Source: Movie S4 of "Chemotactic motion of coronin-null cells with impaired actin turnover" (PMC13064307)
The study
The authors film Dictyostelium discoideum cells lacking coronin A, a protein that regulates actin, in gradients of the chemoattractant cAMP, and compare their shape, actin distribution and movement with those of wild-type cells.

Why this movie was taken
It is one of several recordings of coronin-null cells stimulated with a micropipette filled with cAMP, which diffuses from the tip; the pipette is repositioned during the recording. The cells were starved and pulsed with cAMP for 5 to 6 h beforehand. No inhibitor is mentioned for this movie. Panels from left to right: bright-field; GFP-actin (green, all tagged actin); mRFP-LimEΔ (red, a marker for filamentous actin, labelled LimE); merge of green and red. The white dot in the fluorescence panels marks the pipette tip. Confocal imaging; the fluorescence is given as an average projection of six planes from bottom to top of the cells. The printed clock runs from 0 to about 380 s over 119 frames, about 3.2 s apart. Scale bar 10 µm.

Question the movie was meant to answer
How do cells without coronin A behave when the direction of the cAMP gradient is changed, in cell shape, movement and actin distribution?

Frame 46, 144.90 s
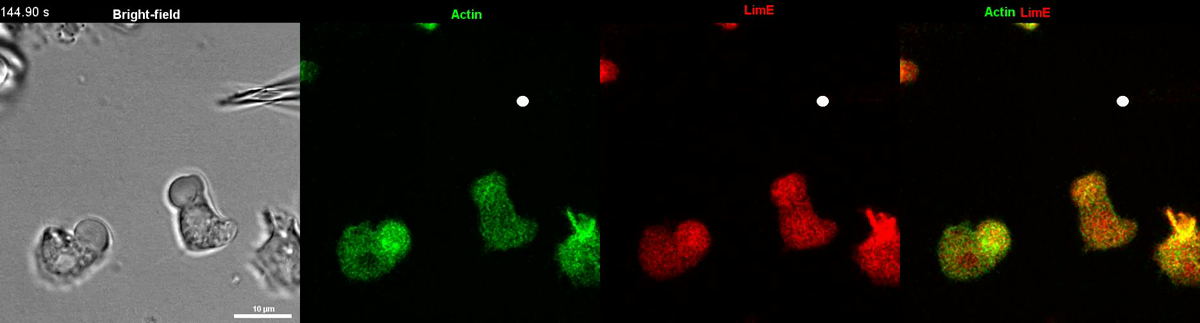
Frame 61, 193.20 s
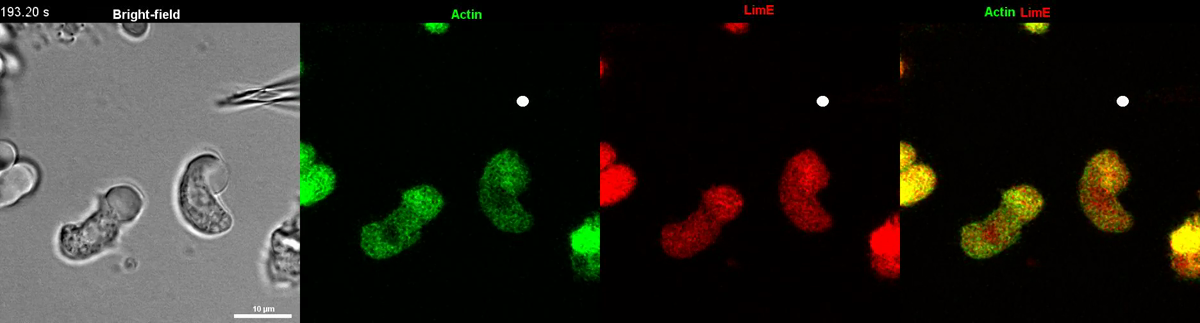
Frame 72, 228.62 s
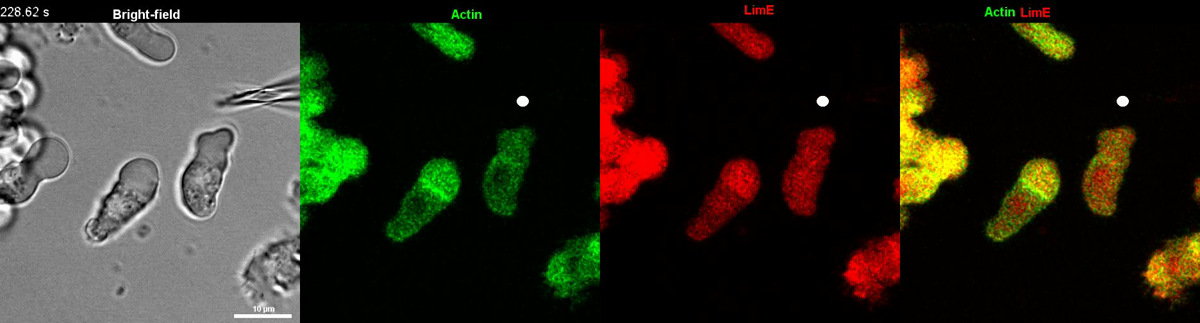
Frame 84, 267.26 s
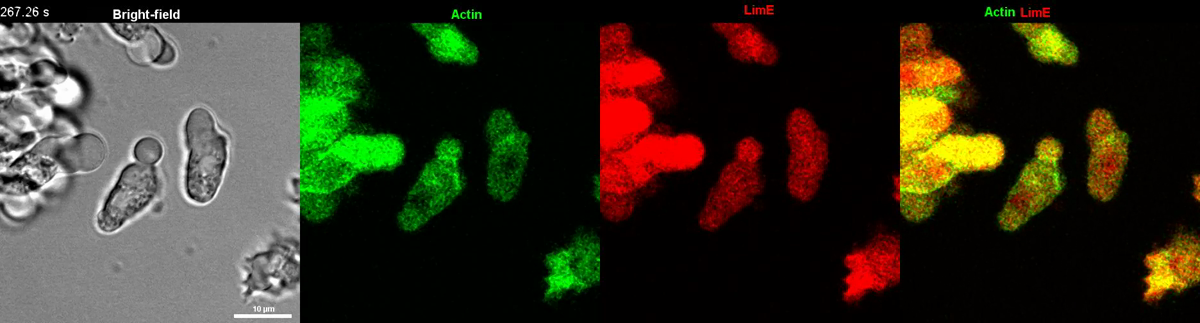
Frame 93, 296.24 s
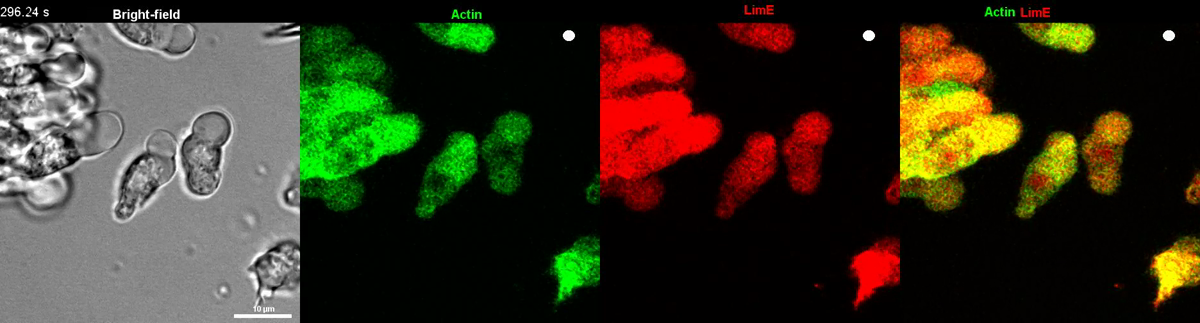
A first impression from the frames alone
Lobe formation looks quasi-periodic, and its interval seems to shorten from about 25 s to about 16 s. Seen: taking lobe onsets from the notes, the left cell starts new lobes at about 142, 167, 193, 219 and 245 s (intervals near 25-26 s) while climbing toward a stationary pipette. It then starts lobes at about 267, 283, 300, 316 and 332 s (intervals near 16 s) around and after the pipette's reappearance. Each time carries an error of at least one frame (3.2 s), and before 142 s the intervals are irregular. Inference: a cortical cycle (build cortex, raise pressure, detach, rebuild) may pace the front, and its rate may depend on local cAMP, on contact with the right cell or on how much actin must be cleared. Established: Dictyostelium actin and Ras/PI3K signalling can oscillate on tens-of-seconds time scales, so a regular rhythm is plausible. A step change in its period with gradient position would be worth knowing.

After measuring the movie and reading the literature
Uneven lobe timing in a mutant amoeba
One crawling amoeba lacking coronin A threw out a rounded lobe about every 20 seconds, and the gaps did shorten late in the film (about 26 to 17 seconds), but they were equally short at the start, the neighbouring cell showed no clear change, and nothing measured ties the timing to the chemical source or to touching a neighbour.

What could not be tested comes first: cAMP was not measured, neither gradient nor contact was changed alone, wild-type fronts were not scored, and my scoring was not blind. Cause and mechanism stay open.

Cells without coronin A advance in jumps: a rounded lobe bursts from the front, fills, and another follows. In the left cell I measured the area newly covered in each frame. All 10 of the reader's 10 lobes are there as sharp jumps and agree with bright field. From frame 45 to 77 the four intervals average 25.8 s; from 77 to 115 the seven average 17.5 s (p = 0.014). The shortening is there.

Its reading as a clock reset by the gradient is not supported. The reader set aside the start as irregular, yet the first four intervals average 17.7 s, as short as the end. The pattern over the film is fast-slow-fast, and a three-phase test is marginal (p = 0.033 to 0.058 depending on which small lobes count). Intervals do not follow distance to the pipette (17 intervals, p = 0.46), although mean distance was greater in the slow phase (25 against 20 µm), which leaves a cAMP effect possible. Touching the neighbour began at frame 88, after the first shorter interval, and six later lobes were not synchronised with the neighbour beyond chance (p = 0.28). The right cell's 20 intervals average 14.5 s and fall from 15.9 to 13.0 s, not significantly (p = 0.21); up to frame 105 they hardly change (15.9 to 15.3 s).

The rhythm is looser than 'quasi-periodic' suggests. Left-cell intervals vary by 27% and right-cell ones by 35%. They are more even than purely random events, but how much more depends on whether small side lobes are counted, and no single recovery time fits both cells. Two other coronin-null movies, one cell each, show repeated irregular jumps; no movie repeats the change.

Wild-type cells start a pseudopod every 15.4 s on average (PMC7725310), and a cAMP gradient did not alter that interval (PMC2729408). The source paper shows these cells in Fig. 2B and never times the lobes.

I put ordinary irregular serial protrusion at about 60%. What is new is small: lobe intervals for two mutant cells. A decision needs many cells at 0.5-1 s per frame, scored blind, with only cAMP or only contact changed.

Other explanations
1) Rate set by cAMP gradient (about 0.15). For: slow phase follows the pipette's jump to about 35 µm; mean distance at lobe onset is larger in the slow phase (25.1 µm) than the fast one (19.5 µm). Against: no rank correlation of interval with distance (p = 0.46 and 0.42, n = 17 and 11); intervals stay 7-9.5 frames while the cell goes from 31 to 19 µm. Tip distance is only a stand-in for cAMP, and the arriving cell stream may secrete cAMP.
2) Reorientation or cell state (about 0.1): short intervals early, slow after the turn, short again around the later pipette moves (frames 81-86, 109-119). Fits the fast-slow-fast shape in one cell; untested, and the first short intervals precede the first pipette move.
3) Contact with the right cell (about 0.05). Against: contact starts at frame 88, after the first shorter interval (77 to 83.5); short intervals early without contact; left-right onsets not synchronised beyond chance (6 left lobes, p = 0.28). Small numbers.
4) True cortical oscillator (about 0.07). For: uneven-but-not-random spacing. Against: CV 0.27-0.40 in two cells. Lobe size does not predict the interval before or after (Spearman 0.29 and 0.27, p = 0.25 and 0.28, n = 18), a weak test.
5) Artefact or scoring choice (about 0.03): lobes are seen in bright field and fluorescence; but statistics shift with inclusion of small lobes.

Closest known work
Nearest opened: PMC7725310 (passages): starved wild-type Dictyostelium, 996 pseudopods, mean interval 15.4 s, starts stochastic first-order events. Same: serial protrusions on the same time scale. Different: wild-type pseudopods rather than coronin-null hyaline lobes; there the starts after a stop are random, without delay.
PMC2729408 (opened, passages): 835 pseudopods in 28 wild-type cells; interval not affected by a cAMP gradient. Different: shallow gradient, wild type.
PMC13064307 (source, opened): the same cells, no timing.
Abstracts only: PMC4758609, PMC11658709 (actin and Rac1 oscillations); PMC12869658, PMC9037949, PMC6375592 (blebs).
Left as new: lobe intervals for two coronin-null cells, mean 20.2 s (18 intervals) and 14.5 s (20 intervals). I did not find these in print within the searches made.

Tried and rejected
In my first draft I inferred a 10-13 s recovery time; withdrawn, because a 3-frame left interval and 2-3.5-frame right intervals contradict it. I also leaned on the whole-film single-split p = 0.33, which is weak against a fast-slow-fast pattern; replaced by the three-phase test. 'Fast phase lies farther from the pipette' was withdrawn: its mean distance is shorter. Left-right synchrony (p = 0.28) and lobe size predicting interval (p = 0.25, 0.28) were not found. First right-cell segmentation followed the wrong object and was redone. First traces of MOESM2/3 were noise-dominated.

